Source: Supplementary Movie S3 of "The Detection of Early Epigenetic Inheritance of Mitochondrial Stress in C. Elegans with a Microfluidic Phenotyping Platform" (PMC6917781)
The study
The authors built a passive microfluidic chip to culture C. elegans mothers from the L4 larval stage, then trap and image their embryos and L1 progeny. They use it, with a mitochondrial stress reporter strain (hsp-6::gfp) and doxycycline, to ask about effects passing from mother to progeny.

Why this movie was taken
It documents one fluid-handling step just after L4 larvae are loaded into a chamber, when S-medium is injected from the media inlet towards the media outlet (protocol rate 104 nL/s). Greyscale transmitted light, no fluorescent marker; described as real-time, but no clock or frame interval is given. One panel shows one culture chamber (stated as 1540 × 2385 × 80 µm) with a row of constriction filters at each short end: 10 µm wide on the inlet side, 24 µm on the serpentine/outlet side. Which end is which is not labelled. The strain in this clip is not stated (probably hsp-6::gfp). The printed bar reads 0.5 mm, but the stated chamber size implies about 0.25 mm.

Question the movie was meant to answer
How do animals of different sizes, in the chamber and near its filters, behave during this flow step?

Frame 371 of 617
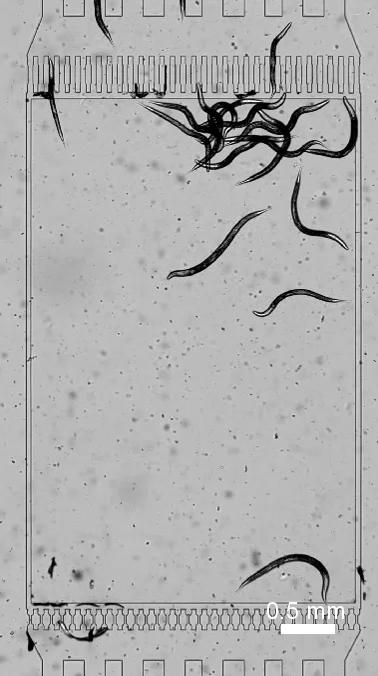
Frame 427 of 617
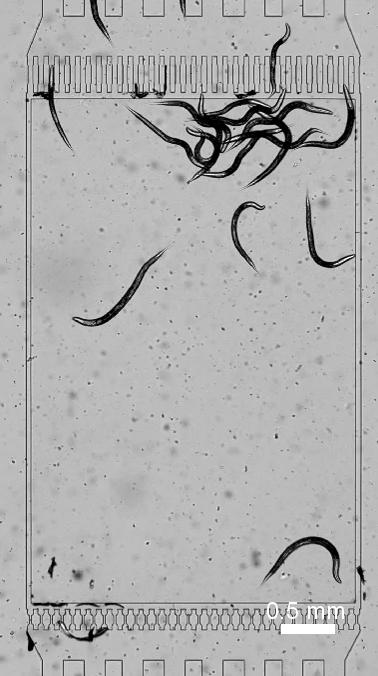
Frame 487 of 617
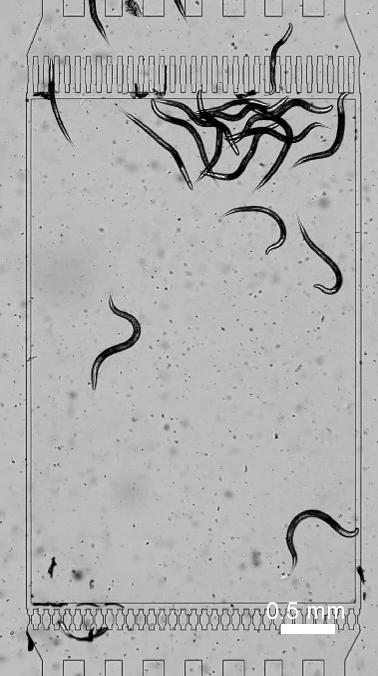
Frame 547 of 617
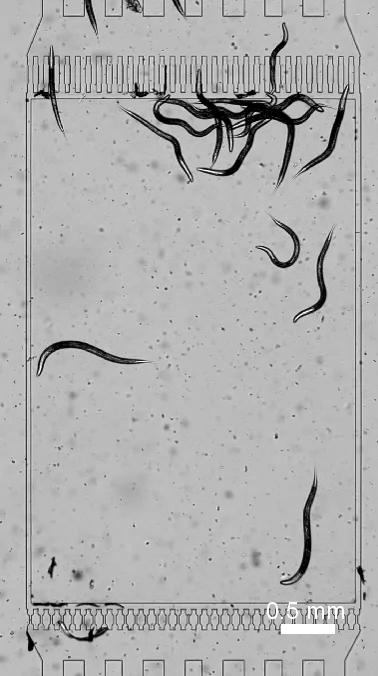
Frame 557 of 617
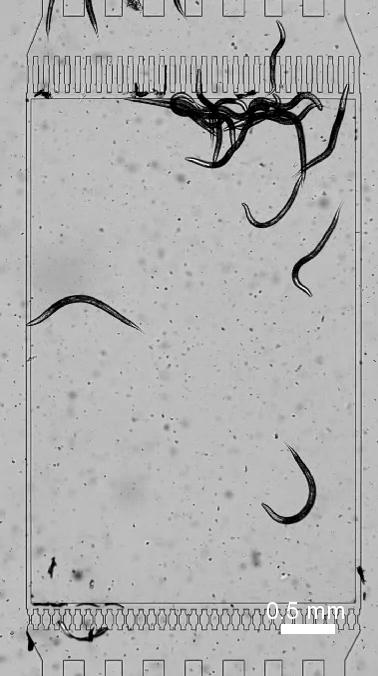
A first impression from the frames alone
Larvae in the crowd hold almost fixed postures while free neighbours keep thrashing. Seen: across the displayed frames from about 388 to 547, several bodies in the crowd keep nearly the same curve and place, including ends that hang freely in open medium. Loose larvae less than a body length away change posture constantly. The specks are almost still, so flow is not pinning the crowd, and contact cannot directly stop a free end from bending. Inference: contact or crowding may put some larvae into a low-activity state, beyond simple mechanical jamming. Known from other work: C. elegans in liquid alternates swimming with quiescent bouts, and touch alters locomotion. This weakens the notes' picture of a crowd held only by contact. Some members still move (one coils and uncoils), so the crowd is mixed. Sick or exhausted animals could also collect there.

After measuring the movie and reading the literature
Tangled worm larvae nearly stop while neighbours swim
In one clip, while the push of fluid was paused, five measured free ends of young worms tangled at a filter mostly stayed almost still for several seconds while four loose worms nearby kept moving; why they were still was not tested.

What cannot be decided comes first. Whether contact, restraint or crowding causes the stillness needs the same larva followed into and out of the tangle, a held lone larva without flow, and pharyngeal pumping. None is available here, and no other movie gives a fair repeat (0 of 4).

The stillness itself is real, in one tangle and one pause in flow. Of five free ends of tangled larvae tracked within frames 397-541, all five have median movements (0.3-1.3 px per two frames) well below the loose-worm median of 13 px and below its 10th percentile. Only two of five, the arched larva's tail and the left-edge head, are consistently slow; the other three also show occasional large steps, from head movements or tracking jumps. No frames are duplicated.

Several results narrow the claim. The arched tail creeps about 21 px and moves more towards the end. One tangled larva coils and sweeps throughout. One of four loose larvae bends about half as much as the others. Crowd outline overlap is inflated by its density: 0.65 in the still period against 0.47 even when stirred.

The context matters. The specks the reader used to judge flow are stuck debris. Loose larvae are better tracers: they barely drift in the still window and are swept up at 7.6 px/frame after frame 545. Crowd activity falls from 0.43 to 0.10 through the pause and rises to 0.46 when flow returns, partly as passive stirring.

The likeliest account is restraint: larvae still snagged at the filter or threaded through neighbours undulate little once the push stops. A lone larva held at the filter also settles, its range falling from 33 to under 3 px. But it is one animal, was slow already, and a second measure of its tip shows no fall, so it hints that crowding is unnecessary and proves nothing. Mechanical stalling explains a still tail well and still free heads poorly. Weaker larvae staying behind remains possible. A sleep-like state is not shown.

The source paper does not report this. Its Fig. 2c is one still of the packed crowd, and its text and supplement describe only washing. The nearest opened paper, PMC6834590, found that partial compression in a chip increases quiescence in single adults; PMC12205622 found that trapped worms go quiet. What remains new is a description: slow free ends of tangled L4s beside moving loose ones. A clean test would hold single L4s at one point, against a post or other larvae, without flow, and score free-head bending and pumping.

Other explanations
1. Purely mechanical, about 25%. For: a body held at its front sends no wave to its tail, fits the arch tail. Against: the left-edge and S-body heads are free yet slow. Not tested.
2. Selection, about 20%. For: weak or exhausted larvae would stay at the filter while swimmers leave; the upper loose worms left the tangle from about frame 300. Against: the crowd was very active at frames 91-250 and some heads swing at 583-617, but flow moves bodies in part of this and identities are lost. Not excluded.
3. Contact- or crowd-specific low-activity state, about 8%. For: slow free heads. Against: active larva in the crowd, lone held larva also settles, heads still move, and the window is short (144 frames, about 6 s only if 25 frames/s, inferred), against published bouts of a minute or more.
4. Artefact (duplicates, phase sampling, strong flow pinning), under 2%. For: specks were no flow gauge. Against: checks.

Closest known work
Nearest: PMC6834590 (opened by passages). Single adults in microfluidic chambers show quiescent bouts; partial compression raises total sleep nearly fourfold, dependent on mec-10. Same: restraint in a chip goes with stillness. Differs: adults, onset about 51 min, bouts 1.3 min or more, no contact between worms.
PMC12205622 (opened by passages): fungal trapping stops movement and pumping through mechanosensory, ALA and RIS neurons; glue was used to mimic restraint. Differs: adults, adhesive hold.
PMC2834598 (opened by passages): swimming alternates with quiescence lasting minutes. Differs: no restraint.
PMC2430527 (opened by passages): contact with posts speeds bending, mec-4/mec-10-dependent; the opposite direction.
PMC7939084 (not opened, abstract opening): flow affects adult sleep; a lead only.
Left as new: only the description that free ends of L4s in a tangle are slow in a flow pause while loose L4s move, in one clip. Searches 21, 22, 29, 30, 31, 34, 35 (open-access titles and abstracts) found no paper on it.

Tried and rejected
- Beat period of loose worms: spectral peaks weak (power 0.18-0.66) and inconsistent, no rate claimed.
- Specks as flow tracers: stuck.
- First tip-finder: failed for arch tail, right-wall tail and lone larva; redone for the arch tail and lone larva, where the early lone-larva values remain unreliable.
- Lone larva as a clean control against crowding: downgraded, n=1, already slow, and two measures disagree.
- Movie S2 as negative control: flow keeps stirring it.
- Showing that the same larvae reawaken after 545: identities lost.

